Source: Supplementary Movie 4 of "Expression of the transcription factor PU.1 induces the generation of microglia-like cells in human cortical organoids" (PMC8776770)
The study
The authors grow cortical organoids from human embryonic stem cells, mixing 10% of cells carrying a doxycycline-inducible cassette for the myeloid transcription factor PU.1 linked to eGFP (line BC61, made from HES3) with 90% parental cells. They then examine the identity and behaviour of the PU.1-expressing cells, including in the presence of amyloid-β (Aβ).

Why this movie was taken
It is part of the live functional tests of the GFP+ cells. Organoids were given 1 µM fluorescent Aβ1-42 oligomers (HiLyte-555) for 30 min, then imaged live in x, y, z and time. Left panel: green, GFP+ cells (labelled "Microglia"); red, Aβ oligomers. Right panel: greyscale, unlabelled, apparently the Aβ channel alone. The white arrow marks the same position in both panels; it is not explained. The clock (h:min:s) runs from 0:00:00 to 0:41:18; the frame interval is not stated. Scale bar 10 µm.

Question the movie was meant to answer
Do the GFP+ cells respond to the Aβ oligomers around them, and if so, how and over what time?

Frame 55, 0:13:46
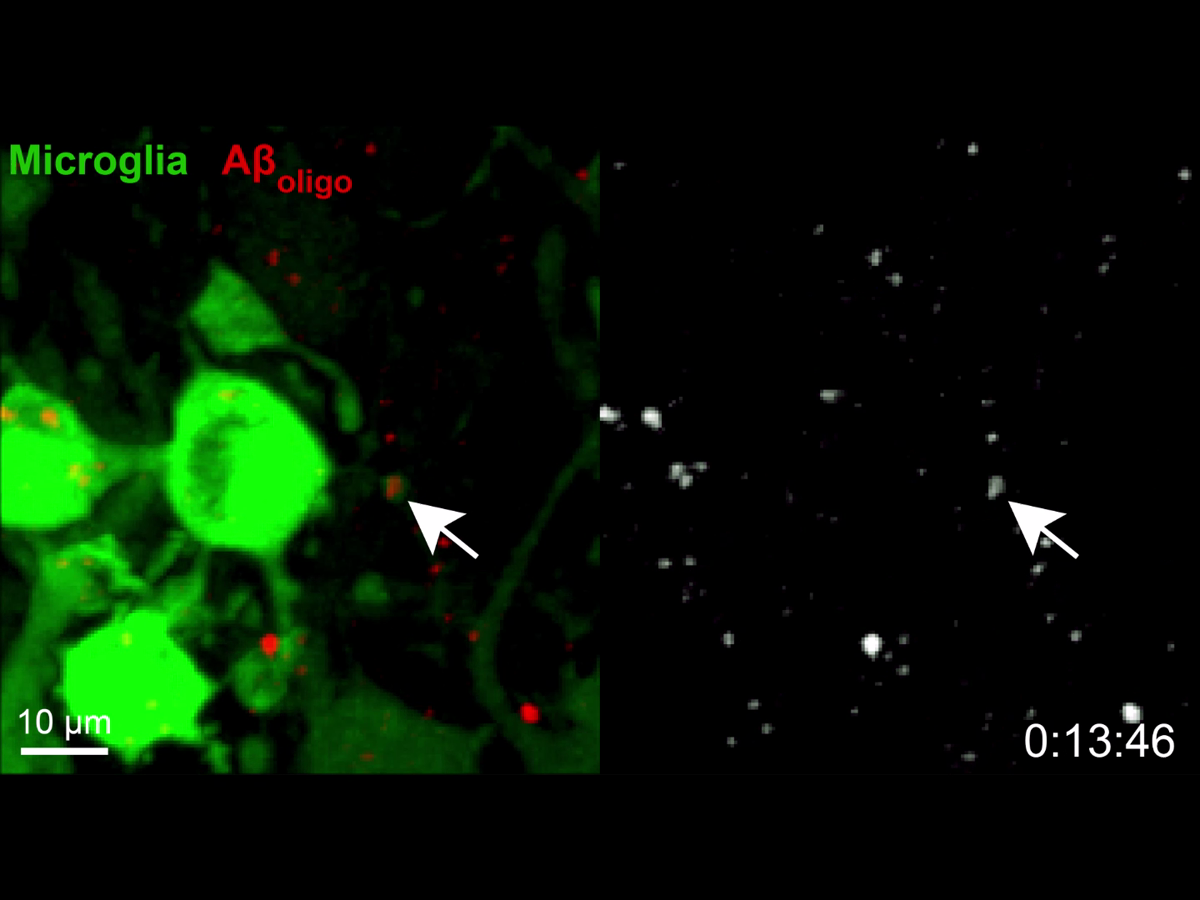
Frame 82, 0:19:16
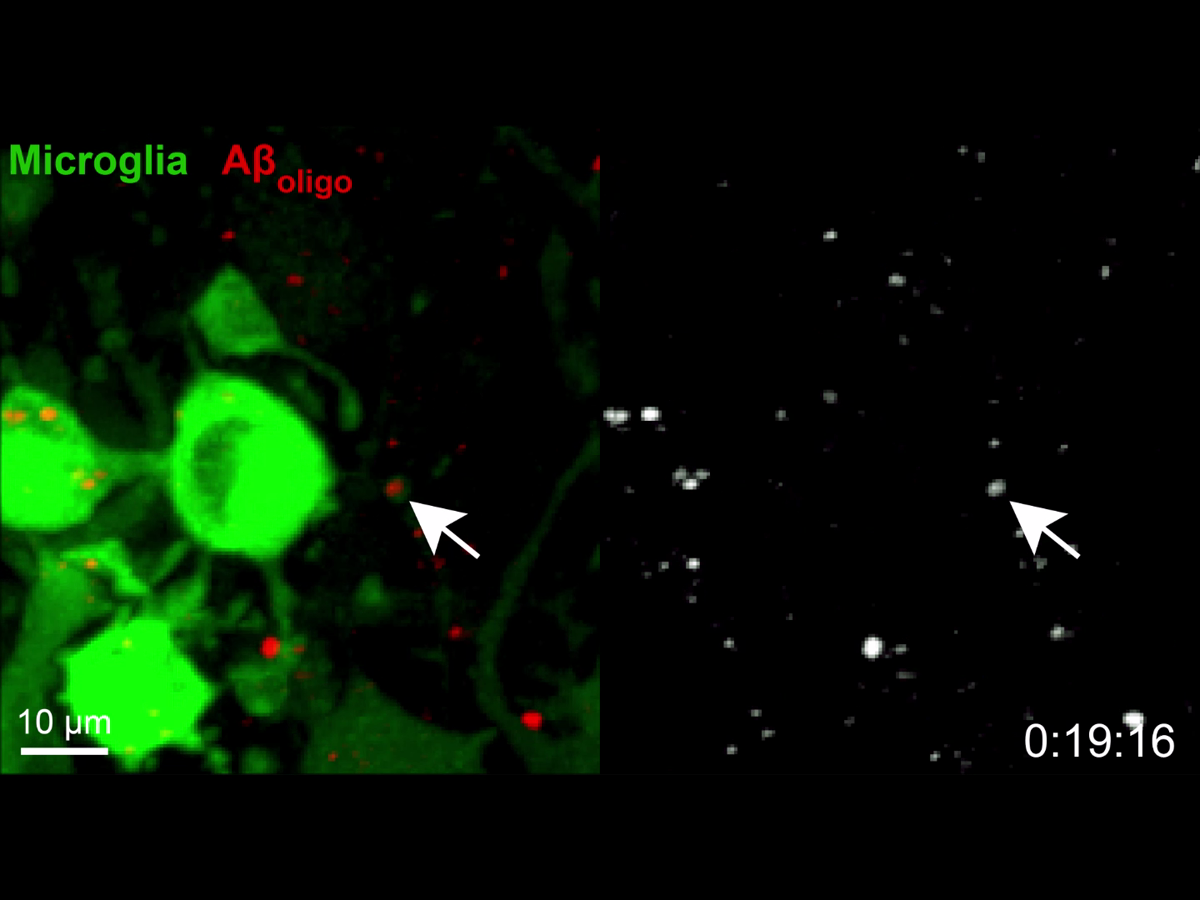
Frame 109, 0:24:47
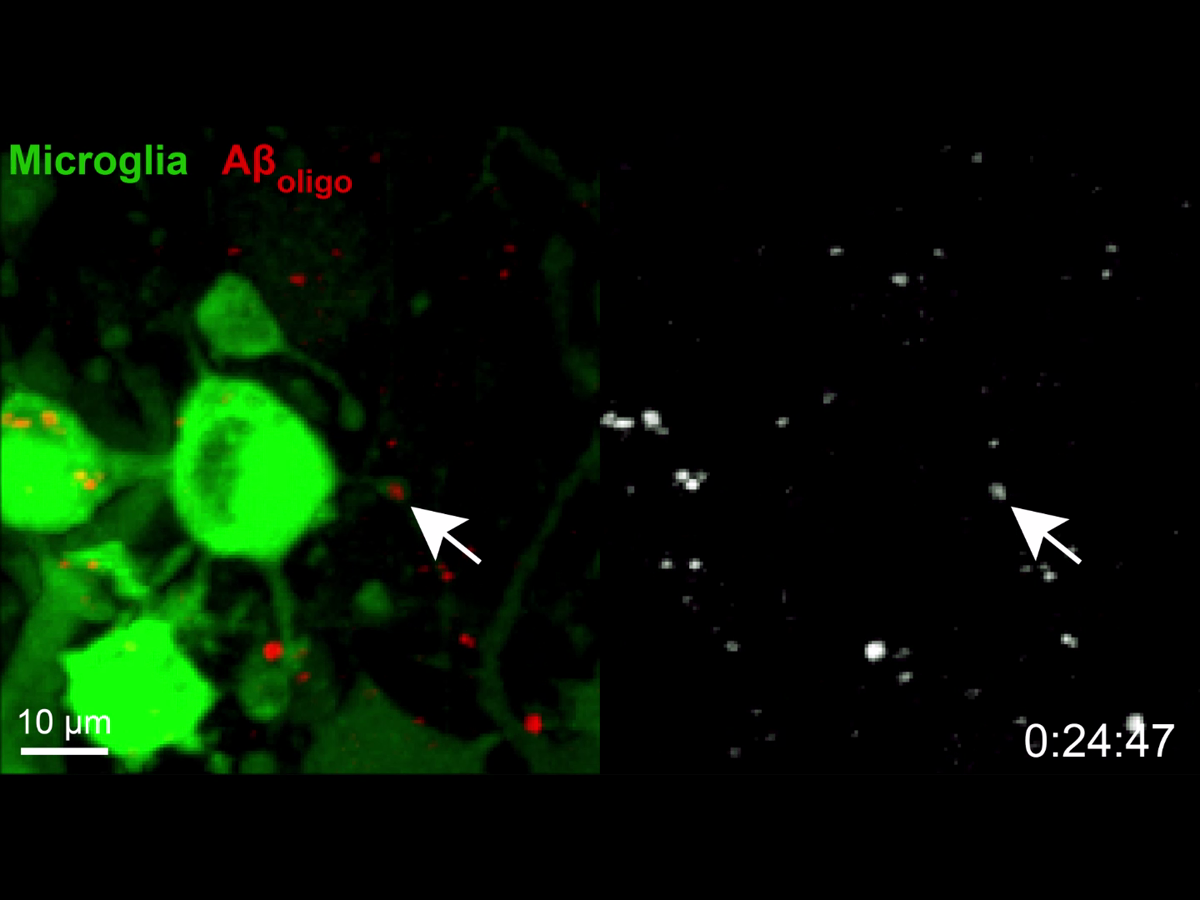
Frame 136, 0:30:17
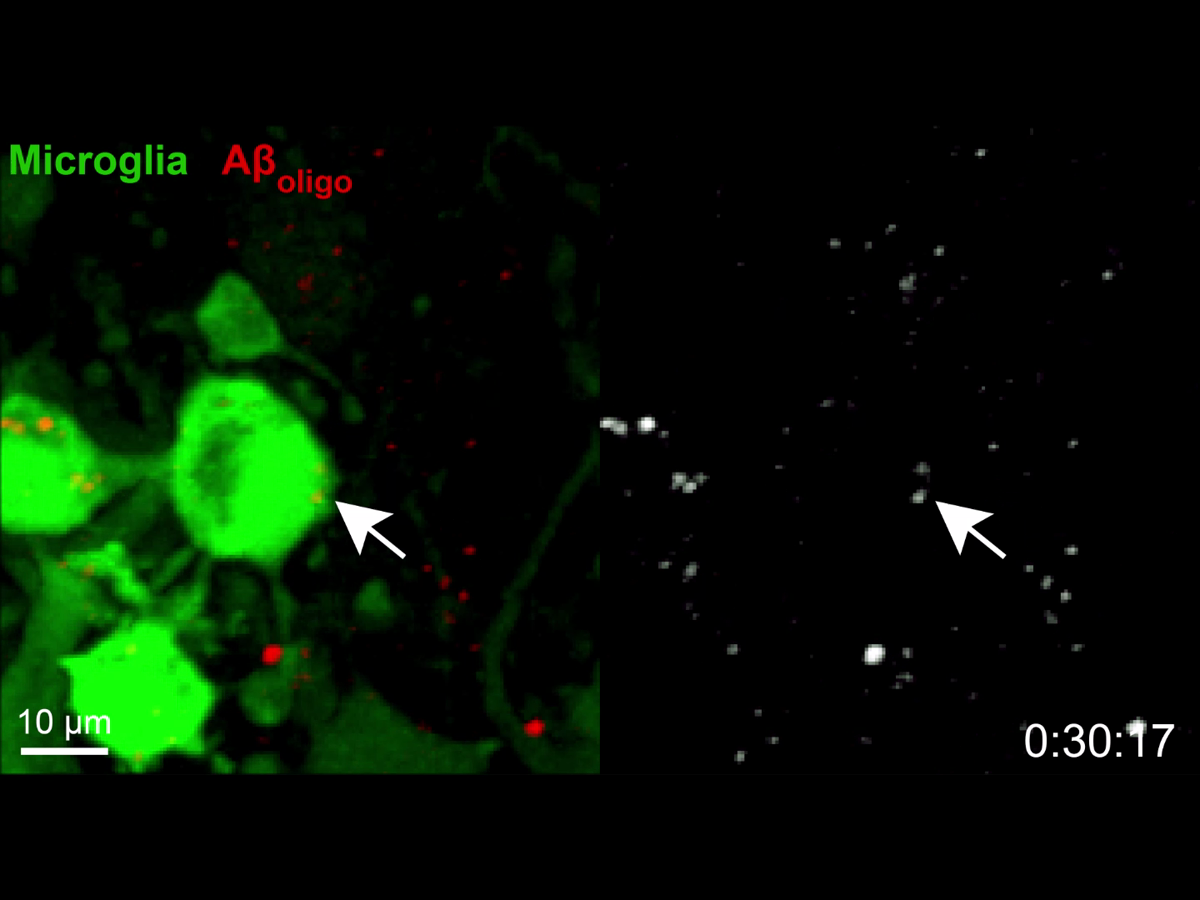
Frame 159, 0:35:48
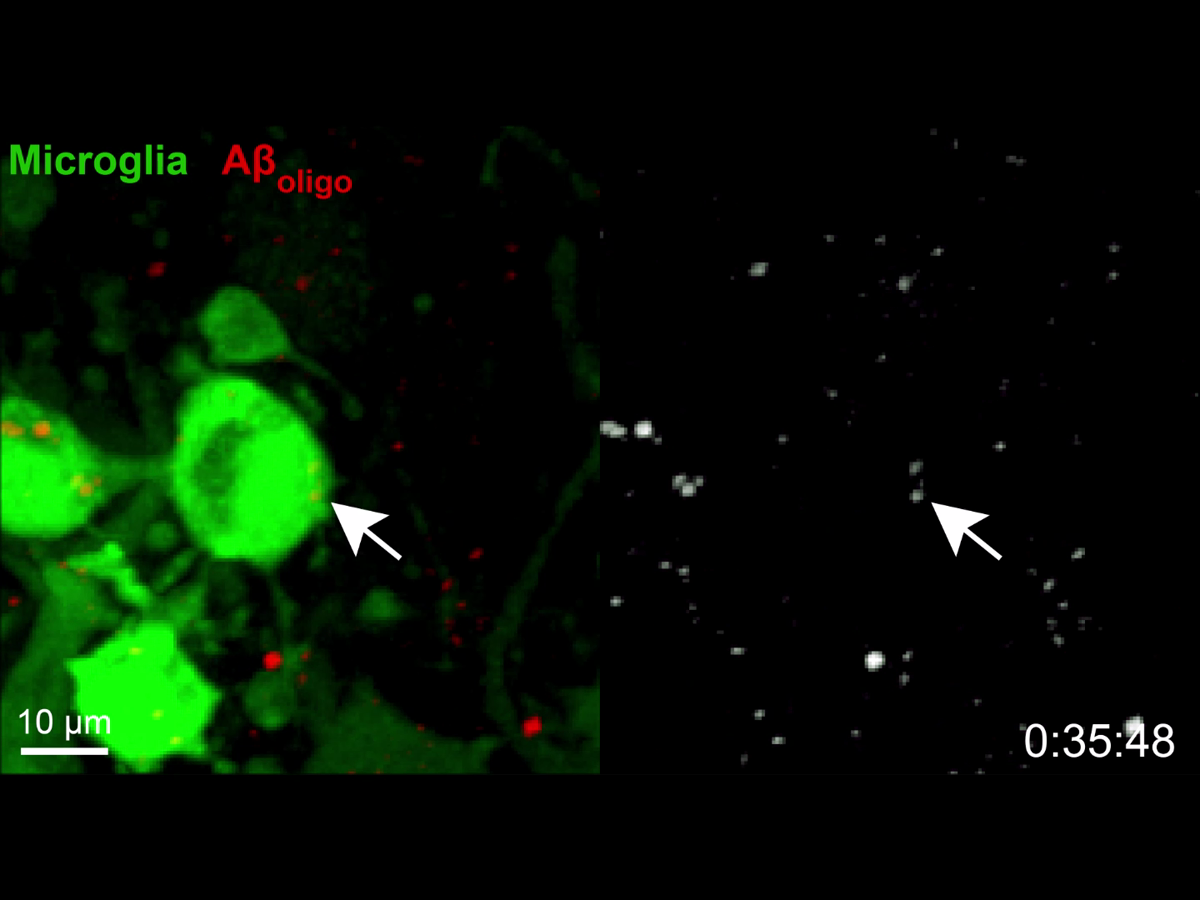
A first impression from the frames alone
Capture and delivery are separate steps: a hold of about 11 min, then a fast haul to the soma. Seen: Aβ sits in a faint GFP rim from 0:13:46 to 0:24:47 with no net approach. It then covers roughly 8-9 µm in about 5.5 min and stops at the cell margin. Rim and cargo move together while a nearby free punctum stays put. Established: macrophages can hold bacteria on filopodia until a lamellipodium arrives (PMC3791455). Inference: the process needs a second trigger, such as accumulated receptor signalling, cup closure, or contact with the faint sheet beside the strand. Only two intervals sample the haul, so its true speed and smoothness are unknown.

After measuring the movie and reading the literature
Captured amyloid waits, then is reeled in
In one event, a small green bead carrying amyloid stayed about 8 micrometres from a microglia-like cell for at least 25 minutes and then reached the cell's edge within two imaging intervals; what started the move cannot be told.

The 'second trigger' is not tested here: it needs many captures, inert-bead controls, z data and faster imaging. There is one hold-then-haul event.

What is seen: a faint green bead lies about 8 µm from the central GFP+ cell, with a faint strand and sheet between them. From 13:46 to 24:47 its Aβ stays 7.2-7.6 µm from the cell margin; one time point later it is at 3.3 µm, and at 30:17 it is at the edge, 0.2-1.1 µm inside depending on threshold. Time points are 2:45 apart. My first drift estimate (4 px) was too small; spots give about 17 px over the movie, some tissue more. After correction, hold steps are 0.2-0.8 µm and the two haul steps 4.2 and 5.1 µm, so the change of pace stands. Green and Aβ moved in together at 27:32.

What is wrong in the finding: the hold is not 11 min. The bead, already overlapping one Aβ spot, was at the same distance from 0:00. At 13:46 a second spot joined it. The wait was at least 24:47, its start unseen. 'Fast' is also unsupported: about 1.5 µm/min on average, below 3.61 µm/min for retracting phagocytic branches in zebrafish.

What might start the haul: the weakest point of the green link rose from 8-11 to 19-28 units around the haul, but it was 35 at the start, when nothing moved. Bead and neighbour tip dimmed together, so focus or bleaching is mixed in. Of two followed deposits on or beside GFP outside somata, one was hauled and one was not in 41 min; the GFP beside the second faded, so it is a weak comparison. A bead in Movie 3 stayed in place throughout, without any Aβ channel. Retraction after a variable wait covers all this. Entry into the soma, and bead and soma being one cell, are inferred from a projection. The two final spots match the earlier blob in summed signal, but a weak spot was there before.

The source paper shows this event in Fig. 3i without describing the plateau; Supplementary Figs 5 and 6 add no timing. Nearest paper: PMC9674339, tip phagosomes carried to the soma. Long macrophage holds and separate holding and hauling are also known. What remains is one example with Aβ in these cells, with a second deposit gained before delivery.

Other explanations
(1) Retraction with variable waiting, no trigger (0.58, within the best account). For: the bead waited at least 24:47; in 1 of 2 followed deposits no haul came in 41 min. Against: only 2 deposits, and the GFP beside the unhauled one faded from 136 to 38, so it is a weak comparison.
(2) The second deposit triggers the haul (0.05). For: order. Against: four stationary intervals follow the merger; n=1.
(3) Restored link or sheet contact triggers it (0.07). For: the weakest point of green between soma and bead rose from 8.2 (16:31) and 10.9 (19:16) to 19.1, 22.3 and 27.9 at 22:02, 24:47 and 27:32, while the neighbour tip dimmed. Against: the same measure was 34.9 at 0:00 and 27.8 at 2:45 with no haul, so a strong link is not sufficient; dim signal, no z.
(4) Accumulated receptor signalling or cup closure (0.05): no signal in the movie reports either.
(5) Bead is debris or another cell's, swept in or passing above or below (0.20). For: projection, several GFP+ cells. Against: visible strand, joint movement to the soma edge.
(6) Drift, repeated frames or display artefact (0.05). Against: about 37-44 px per haul step after correction, against drift of about 3 px or less.

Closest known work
Nearest: PMC9674339 (opened). Zebrafish microglia form phagosomes at branch tips (mean branch 20 µm), then transport them to the soma; centrosome entry into a branch is rate-limiting; phagocytic branches retract at 3.61 µm/min. Same: tip capture and delivery as separate stages. Differs: apoptotic neurons, in vivo.
PMC3791455 (opened): macrophage filopodia hold E. coli; 15 of 25 contacts lasted at least 16 min, some up to 40 min. Same: long, variable holds. Differs: the lamellipodium comes out to the bacterium.
PMC6032007 (opened): in receptor-transfected cells one bead is pulled in after about 10 s, another stays on a stalk throughout. Same: holding and hauling separable.
PMC4553390 (opened): zebrafish spinal microglia with cup-tipped processes; mean 27 min to full engulfment of an ablated neuron.
Left as new: one example with Aβ oligomers in PU.1-induced human cells, in which a second deposit joined an already stationary bead before delivery.

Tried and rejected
Whole-image registration as the drift estimate: withdrawn, it underestimated drift (a check against). Drift as cause of the jump: rejected after the corrected estimate. Soma expanding to meet cargo: rejected, margin shifts by only a few pixels. Rim intensity as a cup-closure clock: dropped, a neighbour tip dims too. Stronger soma-bead link as sufficient trigger: fails, link was strongest at 0:00. Threshold 220 mask: failed. Automated links before 13:46: some are swaps. An 11 min hold constant: rejected. Movie 3 as a control for Aβ: no Aβ channel.

